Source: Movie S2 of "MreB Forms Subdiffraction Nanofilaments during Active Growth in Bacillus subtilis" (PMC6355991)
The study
The authors image GFP fusions of MreB, a protein involved in cell wall elongation and rod shape, in live B. subtilis at different growth phases and expression levels. Reports disagree on the size and form of MreB assemblies.

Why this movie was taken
It compares two imaging modes on the same cells. Strain RCL238 carries GFP-MreB as its only MreB, under a xylose-inducible promoter (0.5% xylose). Cells are in exponential growth, on an LB agarose pad at 37°C. There are two panels: conventional TIRF (apparently left, the blurrier one) and SIM-TIRF (apparently right, lateral resolution about 110 nm); the panels carry no labels. The TIRF image is the average of the nine raw images used for each SIM reconstruction. Both show fluorescence near the coverslip. False colour shows GFP intensity, apparently from blue (dim) to yellow (bright). One image per second for 1 min (60 frames). Scale bars 0.5 µm.

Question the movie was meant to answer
What size, shape and orientation do the GFP-MreB signals have in each imaging mode, and how, if at all, do they move over time?

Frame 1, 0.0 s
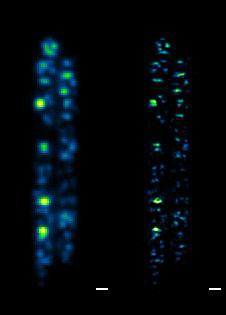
MreB, a bacterial actin homologue, polymerises on the inner face of the B. subtilis membrane. In other work, its assemblies associate with the Rod complex, whose enzymes insert peptidoglycan into the sidewall, and they travel around the cell circumference, driven by wall synthesis rather than treadmilling. That keeps the rod's width steady as it elongates. Here GFP-MreB is the only MreB, so the signal reports the working pool, limited to membrane near the coverslip.

Two adjacent rods or chains lie lengthwise, their outlines traced only by MreB; cell boundaries cannot be placed with confidence. MreB is divided among many discrete assemblies along the sidewalls, with no continuous helix or cable spanning the cells. In TIRF they look like rounded blobs, blurred to the diffraction limit. SIM-TIRF shows narrower patches and short bars, many lying across the long axis, up to roughly 0.3–0.4 µm long; their thickness is near the resolution limit, so true widths may be smaller. One TIRF blob in the left-hand rod separates into two stacked assemblies about 0.2 µm apart, so some apparent single patches are neighbours. Brightness varies widely, probably reflecting different amounts of MreB or unresolved clusters. Transverse bars would suit circumferential travel, but a single frame cannot show motion.

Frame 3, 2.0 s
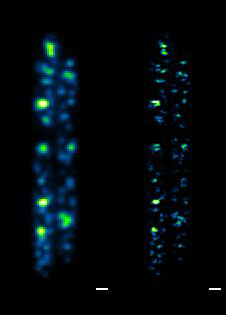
Several MreB assemblies have begun travelling around the rods. In the left-hand rod, the bright upper assembly moves steadily from the outer edge toward the midline, roughly 0.1 µm in two seconds, while the two bright lower ones shift slightly the opposite way. In the right-hand rod, neighbouring patches also seem to part in opposite directions. Opposed motion argues against stage drift, and positions along the length barely change, so travel is mainly circumferential. About 50 nm/s, only a rough estimate over so short an interval, suits the wall-synthesis-driven motion reported elsewhere.

MreB signal also rises at the mid-right edge and in the lower cluster of the right-hand rod, probably as assemblies enter the evanescent field or converge; local assembly is possible. SIM-TIRF resolves the upper travelling blob into a transverse bar with a neighbour, so the TIRF blob contains substructure that may be rearranging as it moves.

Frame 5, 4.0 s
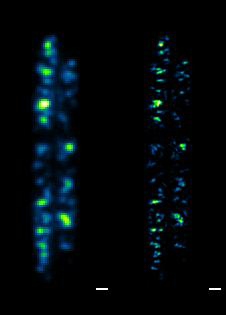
MreB assemblies keep travelling around the circumference, each on its own course. In the left-hand rod, the bright upper assembly continues toward the midline while the one just below it, about 0.65 µm away, moves the opposite way. Both cover roughly 0.1 µm or less in two seconds with almost no lengthwise shift. Opposite travel so close together suggests separate synthesis machines rather than one rotating scaffold.

The assembly at the mid-right edge of the right-hand rod brightens as it moves inward, supporting the earlier idea that it is entering the evanescent field. Patches in the middle of the left-hand rod and the upper right-hand rod fade while others brighten, so bleaching alone cannot explain the loss. SIM-TIRF shows both breaking into dimmer pieces, probably by dispersal or partial disassembly. A bright lower bar becomes longer and dimmer across the rod, and the patch beneath it is now two side-by-side assemblies that TIRF merges into one elongated blob.

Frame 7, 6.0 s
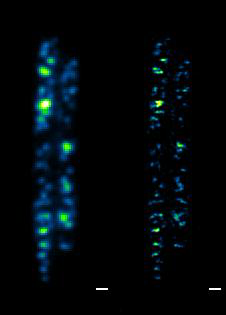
MreB assemblies keep crossing the rods on independent courses, and neighbours now meet and part. In the left-hand rod, the two side-by-side assemblies noted earlier close a gap of about 0.3 µm step by step until SIM-TIRF shows one bright, short bar and the TIRF blob turns compact. They have probably converged from opposite sides, and passing, overlap or fusion cannot yet be distinguished.

The brightest assembly continues toward the midline. The one below it dims while moving outward, as expected if it is curving out of the evanescent field. The mid-right assembly travels inward another 0.1 µm or so, again near 50 nm/s.

The fading lower bar now spans about 0.5 µm across the left-hand rod. It may be stretching or, more likely, separating into unresolved pieces. The right-hand rod's lower cluster also loosens into dimmer parts. Meanwhile a transverse bar brightens near the top of the left-hand rod as the patch above it fades, so the visible pool keeps turning over without uniform bleaching.

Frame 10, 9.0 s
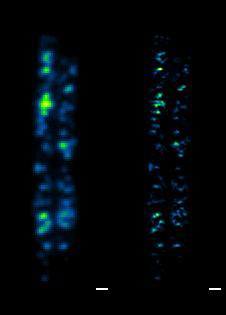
MreB assemblies keep crossing the membrane independently, so each TIRF blob reflects whichever neighbours currently overlap. The mid-right assembly moves about 0.15 µm inward across its rod, still near 50 nm/s, while dimmer MreB patches behind and below it stay put. The TIRF spot therefore splits into a wedge.

In the left-hand rod, the lower assemblies behave like the earlier opposed pairs: one travels a similar distance toward the midline while the next one down drifts outward and nearly vanishes, probably curving out of the evanescent field. The brightest blob lengthens along the rod because another assembly joins just above it from the inner side. SIM-TIRF shows stacked short bars there, not a lengthwise filament.

The lower curve in this rod and the ring-like signal in the right-hand rod likewise resolve into separate small patches. The latter probably reflects further dispersal of the cluster. The faint 0.5 µm bar breaks up and reappears in place, favouring several dim pieces over one stretched polymer.

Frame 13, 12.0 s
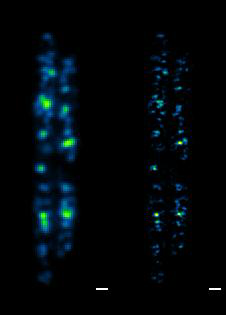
MreB assemblies passing at different levels of the rods keep rearranging the clusters TIRF merges. In the left-hand rod, the patch that joined above the brightest blob now crosses outward about 0.15–0.2 µm in 3 s, while its partner hardly moves. They were therefore probably passing neighbours, not fusing. In the upper right-hand rod, a bar that has crossed from the outer side continues about 0.13 µm past the midline toward the neighbouring rod without lengthwise shift, near 45 nm/s.

The mid-right assembly stops moving inward by about 10 s. Its peak then shifts outward while a neighbour enters from the outer edge. SIM-TIRF still shows two spots about 0.2 µm apart, and the inner one itself shifts about 0.14 µm outward, so blurring in TIRF is not the whole cause. It may have reversed, or an unresolved assembly may be crossing the other way.

Below, the right-hand rod's dispersed ring gathers into one bright core from about 10 s. Its peak rises by about three-quarters but the cluster's total only by about a fifth, so patches probably converge, with local assembly possible. The left-hand rod's lower curve straightens into a lengthwise TIRF streak, but SIM-TIRF resolves stacked patches, not an axial filament.

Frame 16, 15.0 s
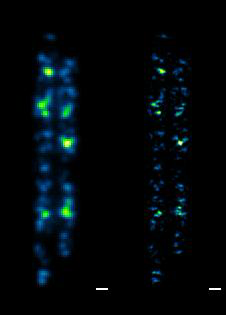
MreB assemblies continue their independent crossings, and this interval shows that the clusters are temporary. The left-hand rod's lengthwise TIRF streak comes apart: its upper patch shifts about 0.1 µm toward the neighbouring rod while the lower one travels about 0.2 µm the other way. An axial filament would not shear like that, so these were stacked, separately moving assemblies. Higher up, the partner that had barely moved now travels outward about 0.2 µm, and a second assembly brightens beneath it. The assembly near the top moves about 0.12 µm toward the midline, near 40 nm/s, brightening into a short SIM-TIRF bar.

At mid-right, the two SIM-TIRF spots close from opposite sides into one bright spot by about 13 s, which then stays near the midline. Both had been moving, so they met rather than merely overlapping more in TIRF; whether the inner one reversed or was replaced by an assembly travelling outward remains unresolved.

Two mid-rod assemblies in the left-hand rod dim while moving inward. Curving out of the evanescent field cannot explain that; probably overlapping pieces separate, or some MreB disassembles.

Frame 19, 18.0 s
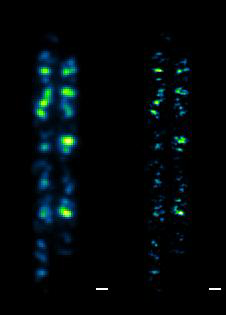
MreB assemblies keep passing on separate paths, and the shapes TIRF makes of them change with each crossing. In the left-hand rod, the top transverse bar continues from the inner side to the midline, about 0.15 µm in 3 s, again near 50 nm/s. Below it, the lower assembly of the bright pair travels outward about 0.2 µm while the upper shifts slightly inward. With a brightening patch above, they form an oblique TIRF streak almost 1 µm long, like part of a helix; SIM-TIRF resolves separate patches.

In the right-hand rod, the slanted assembly above the mid-right spot reverses its tilt as it dims: its upper part moves toward the neighbouring rod and its lower part away, suggesting passing pieces rather than a turning filament. The transverse signal above brightens near the midline, where evanescent entry is a poor explanation; converging patches or local assembly are likelier. Several patches toward the lower ends fade meanwhile.

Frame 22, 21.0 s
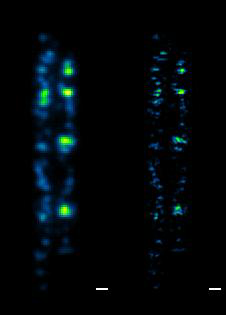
MreB assemblies finish crossings begun earlier. The bar near the top of the left-hand rod, which had come from the inner side to the midline, travels about 0.12 µm further outward, dimming as it nears the edge, probably as the membrane curves out of the evanescent field. Travel across most of the visible surface fits circumferential motion. Toward that rod's lower end, one patch moves inward about 0.2 µm, while the next moves slightly outward.

The helix-like streak loses its slant: its upper assembly moves outward about 0.1 µm, the middle one stays near the midline, and the lowest fades without reaching the edge. SIM-TIRF shows dim pieces where the lowest one was, favouring dispersal or disassembly.

In the upper right-hand rod, the top two assemblies shift oppositely into an upright stack. Below, several pieces gather into a compact, brighter bar near the midline, supporting convergence, though local assembly remains possible.

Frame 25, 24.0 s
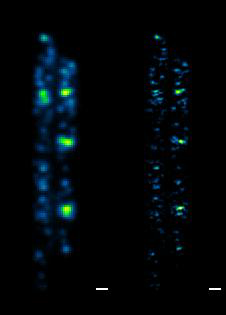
MreB assemblies that briefly lined up now travel past one another, so TIRF shapes dissolve within seconds. In the upper right-hand rod, the upright stack comes apart, mostly after 22 s: its upper member moves about 0.13 µm away from the neighbouring rod and its lower one nearly 0.2 µm toward it, again near 50 nm/s. Both dim; SIM-TIRF shows at least three fainter pieces, so lost overlap probably contributes, though disassembly is possible. The bright bar beneath also travels toward the neighbouring rod, about 0.1 µm.

In the left-hand rod, the upper patch of the curved lower streak moves inward about 0.2 µm while the next barely moves, leaving separate spots rather than a filament.

The mid-right TIRF peak shifts outward, but SIM-TIRF suggests brightness redistributing among pieces of a slanted cluster. At the right-hand rod's lower end, a faint transverse band about 0.5 µm wide becomes a brighter, shorter bar, probably as dim pieces converge or MreB assembles locally.

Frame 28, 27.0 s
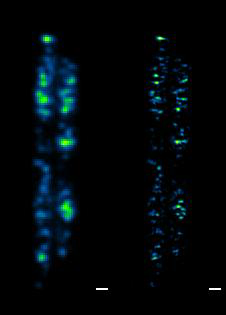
MreB assemblies entering along one flank of the left-hand rod now brighten as they move inward. The top assembly and one near the lower end each travel about 0.12 µm from the outer side toward the midline. Two stacked patches below the top brighten mostly after 25 s while shifting inward similarly. All fit circumferential travel into the evanescent field, though local assembly could add signal.

The mid-right cluster briefly lines up in SIM-TIRF as a thin, bright transverse bar about 0.45–0.5 µm long at 26 s, the most conspicuous so far. By 27 s it is separating into two pieces, so it was more likely neighbours aligned end to end than one long polymer.

The right-hand rod's upper bright bar instead fades in place near the midline, spreading into a dim transverse band, so dispersal or disassembly is likelier than curving out of view. Just below it, two brightening assemblies approach: the lower moves steadily about 0.19 µm away from the neighbouring rod, near 60 nm/s, the upper about 0.1 µm toward it. This rod's compact lower cluster loosens into at least five SIM-TIRF patches, which TIRF merges into a lengthwise blob.

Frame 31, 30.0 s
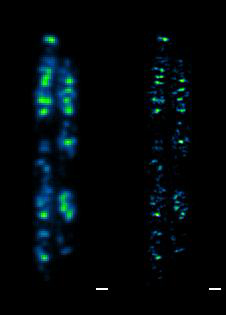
MreB assemblies at neighbouring levels now cross and change sides. In the right-hand rod, the lower of the two approaching assemblies continues about 0.15 µm away from the neighbouring rod, near 50 nm/s, while the upper moves nearly 0.1 µm the other way. They pass about 0.4 µm apart along the length, briefly forming a near-vertical row with two brightening bars above. SIM-TIRF resolves separate, mostly transverse bars, so the row is an alignment, not an axial filament.

In the left-hand rod, the top assembly and the one near the lower end keep their inward course, each moving about 0.12–0.14 µm. Beneath the upper stack, a dim, broad band gathers into a bright bar near the midline within about a second, so convergence or local assembly is likelier than evanescent entry.

The mid-right signal moves outward, mostly after 28 s, becoming one compact SIM-TIRF spot, through travel or changing overlap. The right-hand rod's lower cluster shears into a zigzag as upper and lower patches shift oppositely.

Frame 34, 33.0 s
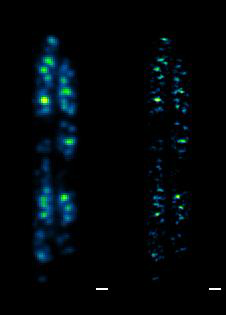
MreB assemblies in the right-hand rod's near-vertical row now slide apart sideways, confirming that it was only an alignment. The top one travels steadily about 0.17 µm toward the neighbouring rod, again near 50–60 nm/s. Lower down, one shifts about 0.1 µm the same way while the lowest shifts slightly outward. They form an oblique TIRF streak at 32 s, then separate into patches.

In the left-hand rod, two side-by-side assemblies about 0.3 µm apart gather into one compact SIM-TIRF bar, and the wide TIRF bar becomes a brighter blob. Convergence explains this well, though local assembly may contribute. The patch beneath disperses into a dim band, and the upper stack becomes a zigzag of separate patches.

Near this rod's lower end, the TIRF peak seems to reverse outward. SIM-TIRF instead suggests that the inward-moving assembly dims while a patch on its outer side brightens, so true reversal is unlikely. The mid-right spot barely moves but widens into a transverse bar.

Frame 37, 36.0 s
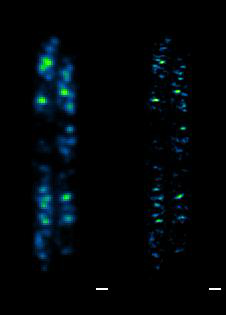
MreB assemblies now include one that disperses within about three seconds. The mid-right spot, prominent since early in the movie, falls from about 33 s: its TIRF peak loses about a third in the first second and nearly two-thirds by 36 s, while the signal over the whole site falls by about half. Its SIM-TIRF bar first breaks into two spots, then, mostly between 34 and 35 s, becomes a dim, patchy transverse band. Neighbouring assemblies hold or brighten meanwhile, so bleaching alone cannot explain it, and the signal fades near the midline rather than leaving at an edge. Separating pieces explain part of the loss; disassembly is possible too. Just above, a patch shifts about 0.1 µm inward while brightening into a short bar.

In the left-hand rod, two apparent lengthwise moves are misleading. The upper TIRF blobs seem to merge, but SIM-TIRF shows the lower bar breaking into dim pieces while nearby patches brighten. Near the lower cluster, one bar fades as another, 0.25 µm below, brightens while moving sideways toward the midline.

Circumferential travel continues: the left-hand rod's brightest assembly moves about 0.1 µm outward, and the right-hand rod's upper bright bar moves similarly toward its neighbour.

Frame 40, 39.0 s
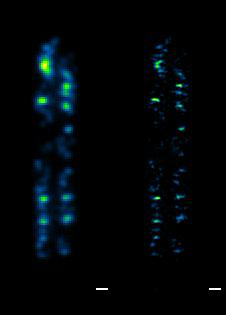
MreB assemblies continue circumferential travel, most clearly in the upper right-hand rod. One brightens while moving steadily about 0.16 µm toward the neighbouring rod, again near 50 nm/s; about 0.8 µm higher, a faint patch brightens into a bar while shifting roughly 0.2 µm the other way. The bright bar between them dims almost in place, so the TIRF peak seems to jump 0.2 µm along the rod. SIM-TIRF shows one bar replacing another, not axial travel.

The same exchange lifts the TIRF peak in the left-hand rod's lower cluster, and near that rod's lower end an outer patch moves inward about 0.2 µm. In its upper cluster, patches gather into a brighter, slanted TIRF blob. SIM-TIRF shows a C-shaped signal there, probably short bars at neighbouring levels touching at one side, though a bent filament cannot be excluded.

The right-hand rod's mid-length band fades further, and its lower slanted bar breaks into dimmer pieces. The left-hand rod's outer transverse bar barely moves, so not every assembly travels at once.

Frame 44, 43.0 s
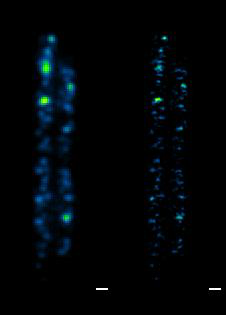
MreB assemblies in the left-hand rod now leave the visible surface in parallel. In the lower cluster, two bright ones 0.9 µm apart each travel steadily nearly 0.2 µm outward in 4 s, near 45 nm/s, dimming as they near the edge. Exit from the evanescent field fits well. A patch beneath crosses inward about 0.17 µm, so nearby assemblies need not share a direction.

The topmost assembly brightens while shifting about 0.15 µm away from the neighbouring rod. The upper C-shaped signal becomes a ladder of transverse bars within a second, so a bent filament is now unlikely. The outer bar that had barely moved now travels about 0.1 µm inward, more slowly.

In the right-hand rod, an upper bar moves about 0.17 µm away from its neighbour. Lower down, one signal fades with little movement while the next brightens in place, suggesting dispersal and convergence respectively, though disassembly and local assembly remain possible. Faint MreB also reappears at the left-hand rod's lower end, which had carried patches for the first half of the movie and emptied around 37 s. Membrane there is therefore visited intermittently; its temporary darkness did not mark the end of the rod.

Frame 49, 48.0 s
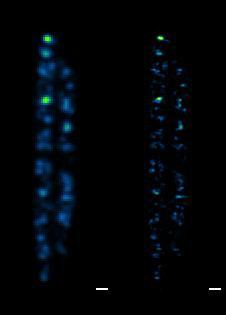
MreB assemblies now disperse at two bright sites while others persist, so clusters differ in lifetime. In the left-hand rod, the upper ladder of bars stays bright until 45 s, then its TIRF peak drops by about two-fifths within a second while the site as a whole loses only about a quarter. TIRF then shows two side-by-side patches and SIM-TIRF many short, dim pieces. The right-hand rod's lower bright cluster fades over the next few seconds as its peak shifts nearly 0.15 µm toward the neighbouring rod, leaving at least four SIM-TIRF patches. Separation probably explains much of both, though disassembly may contribute. The bright assembly below the ladder stays bright while moving inward only about 0.08 µm, so bleaching alone cannot account for these losses.

The topmost assembly moves about 0.2 µm away from the neighbouring rod by 45 s, then stops and brightens in place, favouring convergence or local assembly over evanescent entry. In the lower right-hand rod, SIM-TIRF resolves a thin transverse bar about 0.4 µm long, which TIRF partly merges with the patches above. At the left-hand rod's lower end, the MreB patches that had begun to return brighten further, so this stretch of sidewall is occupied again.

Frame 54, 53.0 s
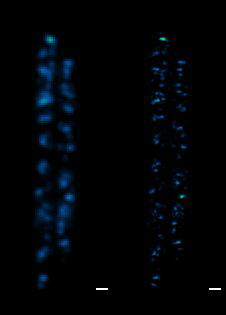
MreB assemblies at two adjacent levels now show contrasting fates. In the lower right-hand rod, the 0.4 µm transverse bar shortens into a compact, brighter SIM-TIRF spot, shifting about 0.1 µm away from the neighbouring rod. Its pieces probably converge, though local assembly is possible. In the left-hand rod beside it, one assembly brightens until about 50 s, then travels outward, covering most of its roughly 0.15 µm in two seconds and dimming, as expected on leaving the evanescent field.

Higher in the left-hand rod, the persistent bright assembly fades from about 50 s into several SIM-TIRF patches around the same site; TIRF shows one broad, dim blob. Dispersal or disassembly is likely, with some bleaching possible. The topmost assembly drifts about 0.1 µm back toward the neighbouring rod, by slow reversal or changing overlap.

The upper right-hand rod's lengthwise TIRF blob resolves into three stacked short bars, again not an axial filament.

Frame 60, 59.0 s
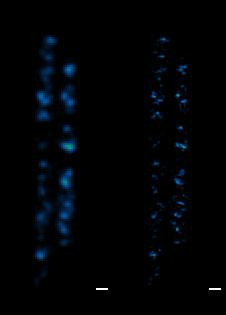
MreB assemblies keep travelling circumferentially as clusters form and dissolve to the movie's end. In the left-hand rod, the lowest assembly moves steadily outward, about 0.2 µm in 5 s (roughly 45 nm/s), and dims near the edge, as expected on leaving the evanescent field. The signal second from the top first shifts about 0.1 µm along the rod without crossing, perhaps as one patch replaces another, then from 55 s crosses inward about 0.25 µm in 4 s, near 60 nm/s.

Mid-length in the right-hand rod, a faint inner patch joins an outer one and the signal brightens steadily. SIM-TIRF resolves a slanted row of pieces about 0.4–0.5 µm across, so convergence is likely, though local assembly may contribute. At nearly the same level in the left-hand rod, an assembly splits and almost vanishes within 3–4 s, probably by dispersal or disassembly. The topmost assembly dims sharply within a second, whereas the lower right-hand rod's compact spot fades over about three seconds. Other sites brighten at the same time, so these losses are partly local, but the visible signal is now under half its starting level, and bleaching probably contributes.

Throughout, SIM-TIRF has shown mostly short, transverse, independently moving assemblies, with no persistent cell-spanning filament.

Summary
MreB polymerises on the inner face of the membrane. In other work, it travels with the Rod complex, driven by sidewall peptidoglycan synthesis, around the circumference (PMC5854468). Here the working pool is split into many separate assemblies, seen only where membrane lies near the coverslip. From 2 s, individual assemblies cross the rods in both directions with little lengthwise travel. Steady crossings have a median speed of about 45 nm/s (middle half 35–55), similar to the roughly 41–55 nm/s reported for this species (PMC11208587, PMC5467245). One in the left-hand rod crosses most of the visible surface, about 0.5 µm, between 12 and 23 s, dimming toward the edge; others leave similarly at 39–43 s and 53–59 s. Crossing neighbours create temporary shapes, including an oblique streak (18 s) and a lengthwise row (30 s), which soon come apart. Some clusters brighten away from the edges, probably by convergence or local assembly; others disperse within one to three seconds (33–36 s, 45–46 s). Total signal falls to under half by 59 s, so bleaching probably accompanies these selective losses.

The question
In TIRF, MreB appears as rounded or irregular blobs, commonly about 0.3–0.5 µm across, sometimes merged into streaks approaching 1 µm. SIM-TIRF resolves patches and short, mostly transverse bars, usually up to about 0.4 µm long and roughly 0.1 µm thick, near the resolution limit. A few reach 0.45–0.5 µm (6, 21 and 26 s) but break up or shorten within seconds, so they may be several assemblies in line. Assemblies move mainly across the long axis, independently, about equally in both directions; some pause. The movie clearly answers apparent shape, orientation and motion: 0 and 39 s show bars, 12–15 s a streak coming apart, and 18–21 s and 39–43 s travel. It only partly answers true size: width, polymer number and hidden membrane remain unresolved. No persistent cell-spanning filament appears.

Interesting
1. Neighbouring assemblies often travel in opposite directions (2–4 s, 27–30 s), and steady crossings divide evenly between the two. Direction may be set independently for each synthesis complex; other work proposes a tug-of-war between oppositely oriented complexes on one filament, with frequent pauses and reversals (PMC11208587). The mid-right signal at 10–13 s could be a reversal, but a passing neighbour is not excluded. Confidence in opposed motion is high; in the cause, moderate. Two-colour tracking of MreB with RodA or PBP2A, and measuring directional correlation against distance, would test this.

2. Some bright clusters away from the edges fade within one to three seconds (33–36 s, 45–46 s), and their peaks fall more than the signal summed over the site. Overlapping pieces therefore probably separate, although MreB may also disassemble. Confidence in fast fading is high; in mechanism, low to moderate. Faster SIM with sparse single-molecule labelling would distinguish them.

3. Some levels stay favoured although individual assemblies pass in seconds. Signal along the upper left-hand and lower right-hand rods in the first 15 s resembles that in the last 15 s (correlation about 0.6), more than when one profile is shifted along the rod, whereas the other two stretches show no such memory. Near mid-length, one short stretch of each rod stays dim throughout, possibly a boundary between cells in a chain. Some regions may favour recruitment or synthesis, but two rods over one minute are too few; confidence is low. Many-cell kymographs compared with randomised positions, plus membrane dye and labelling of new wall with fluorescent D-amino acids, would test this.

